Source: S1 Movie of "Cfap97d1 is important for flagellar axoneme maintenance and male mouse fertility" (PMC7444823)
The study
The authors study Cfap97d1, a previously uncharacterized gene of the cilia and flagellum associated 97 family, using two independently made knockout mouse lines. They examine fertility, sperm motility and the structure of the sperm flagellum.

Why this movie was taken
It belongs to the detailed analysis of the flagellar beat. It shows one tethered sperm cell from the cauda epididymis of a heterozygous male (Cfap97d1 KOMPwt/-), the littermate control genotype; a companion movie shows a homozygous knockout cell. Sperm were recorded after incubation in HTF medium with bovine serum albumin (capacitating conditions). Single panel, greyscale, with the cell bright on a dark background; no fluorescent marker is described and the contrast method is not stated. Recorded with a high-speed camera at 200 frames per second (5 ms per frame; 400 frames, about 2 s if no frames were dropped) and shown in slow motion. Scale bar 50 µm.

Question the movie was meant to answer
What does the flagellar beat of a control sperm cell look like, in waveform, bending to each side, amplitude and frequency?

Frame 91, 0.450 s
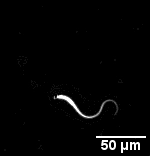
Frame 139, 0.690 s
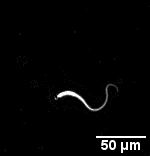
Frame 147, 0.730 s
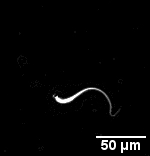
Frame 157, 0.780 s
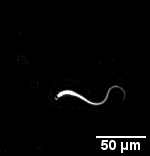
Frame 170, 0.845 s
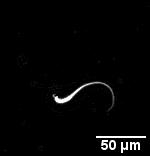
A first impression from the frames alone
One bend direction appears to set beat length while the other stays nearly constant. Seen: the side that starts sharply at the neck turns the midpiece by only about 15-35° in short beats and about 65-85° in the longest ones. The opposite, broad-starting side stays near 45-75° in nearly all beats. My earlier notes put the rank correlation between beat length and sharp-side angle at about 0.9. Established: opposite bends depend on dyneins acting on different sides of the axoneme. Inference: the two half-cycles may be controlled differently, one with a roughly fixed stroke and one with variable duration, so frequency would be tuned through one set of doublets. Angle and duration could also both follow from a common cause, so the direction of causation is open.

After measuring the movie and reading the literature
Slow sperm beats linger in one S-shape
In one control mouse sperm, over 24 tail beats, slow beats differ from fast ones mostly in how long the tail lingers in one S-shape, with its first part bent one way and the next part bent the other, so the movie does not show that one side of the motor sets the pace.

What cannot be tested comes first. There is one control cell, so no repeat; the knockout's midpiece bend never reverses; the head hook is unreadable; nothing shows dynein activity.

A mouse sperm tail bends alternately to two sides. The first reader proposed that one side of the midpiece sets how long a beat lasts while the other is nearly fixed, and inferred that one set of doublets tunes frequency.

I traced the tail in all 400 frames and measured midpiece bend. The main pattern is there. Between beats of 41 and 148 ms the sharp-side bend ranges over 7-66° and tracks period (rho 0.84, 22 beats); the opposite bend stays within 29-61° and hardly does (0.30). By a second splitting rule (24 beats), the eight slowest and eight fastest differ by 72 vs 24 ms on the sharp side and 43 vs 26 ms on the other. Surrogates rarely show as much asymmetry (p=0.042 duration, 0.004 angle).

Several measurements go against the reader. Both halves lengthen in slow beats (rho 0.73). Without the final long beats the opposite angle also rises with period (0.60). Early long beats have shallow sharp bends, and the correlation before frame 180 is weak (0.40, p=0.29). Two of the shorter windows show no significant asymmetry.

The roles also swap along the tail: at 30-50 µm the opposite-signed bend is the variable one. A plain travelling wave might explain matched durations, so I tested it. In 20 of 24 beats the distal hold matches the simultaneous midpiece hold better than the preceding half-beat it would inherit from. Time in this S-shape tracks period (rho 0.95, SD 23 ms) more than time in the mirror shape (0.68, SD 7 ms). So most of the extra time is a slowed phase with both bend directions present, and cannot be credited to one side. It is not a full stop: in late holds the midpiece bend keeps growing.

The cause is untested. Delayed switching is inference; external load is a live rival, because slow beats cluster at the two ends of a swing of the tail base, though the distal tail keeps moving.

The paper calls this beat symmetrical and shows no half-beat timing. The nearest known work, on tethered mouse sperm, reports the same opposite mean curvature in midpiece and principal piece and variable cycle times. What is left is the beat-by-beat link between them, in one cell: a modest lead.

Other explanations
(a) One doublet set tunes frequency (first reader). For: midpiece asymmetry in duration and angle. Against: signs swap distally, both halves lengthen, early correlation weak. Not excluded, because dynein activity is not visible. About 0.12.
(b) Mechanical load from tether, surface or out-of-plane rolling. For: long beats cluster at the two ends of a roughly 90° swing of the tail base; bright tip spots suggest out-of-plane motion. Against: in four holds the tail at 60-75 µm still travels 22-41 px, so the tip is not stuck. Orientation and beat state cannot be separated in one cell. About 0.15.
(c) Tracing or splitting artefact. Against: asymmetry survives two splitting rules and several windows and is visible by eye. For: windows 6-16 and 16-30 µm are not significant and the duration surrogate p is only 0.042. About 0.08.

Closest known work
Nearest: PMC8159377 (opened by keyword passages): tethered mouse sperm; mean shape anti-hook in midpiece and pro-hook in principal piece; large variability in cycle times. Same S-shaped bias and variable period; in the passages read, half-cycles are not separated or related to period. Left as new: that link, in one cell.
PMC7616081 (opened by passages): Chlamydomonas; per-beat area and period strongly correlated, waveform noise peaks at stroke transitions. Same kind; different cell.
PMC5680276 (opened by passages): tethered human sperm; second harmonic makes the beat asymmetric in time. Same temporal asymmetry; not a per-beat period relation.
PMC3854790 (opened by passages): mouse sperm; capacitated wild-type alternate pro- and anti-hook, mutant midpiece stays anti-hook. One-sided midpiece bend; no half-beat timing.
PMC4448887 (opened by passages): adhered human sperm; 4-aminopyridine lowers frequency and increases bending. Across treatment, not beat by beat.
PMC4354980 (opened by passages): mouse sperm; tethered spinning, transient attachment. Bears on the load rival.
PMC10063217 (opened by passages): curvature-switch model that proposes sign-dependent thresholds as an extension; no data on this.

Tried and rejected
Zero crossings alone: bend offset can inflate one side; half-height crossings kept the asymmetry but showed both halves lengthen. Travelling-wave propagation as the whole reason for the matched midpiece and distal durations: rejected, 20 of 24 beats match the simultaneous hold better. Stuck tail tip: rejected. Reading the hook: not resolvable. Knockout as a repeat: its midpiece bend does not reverse. Exactly repeated frames: none.

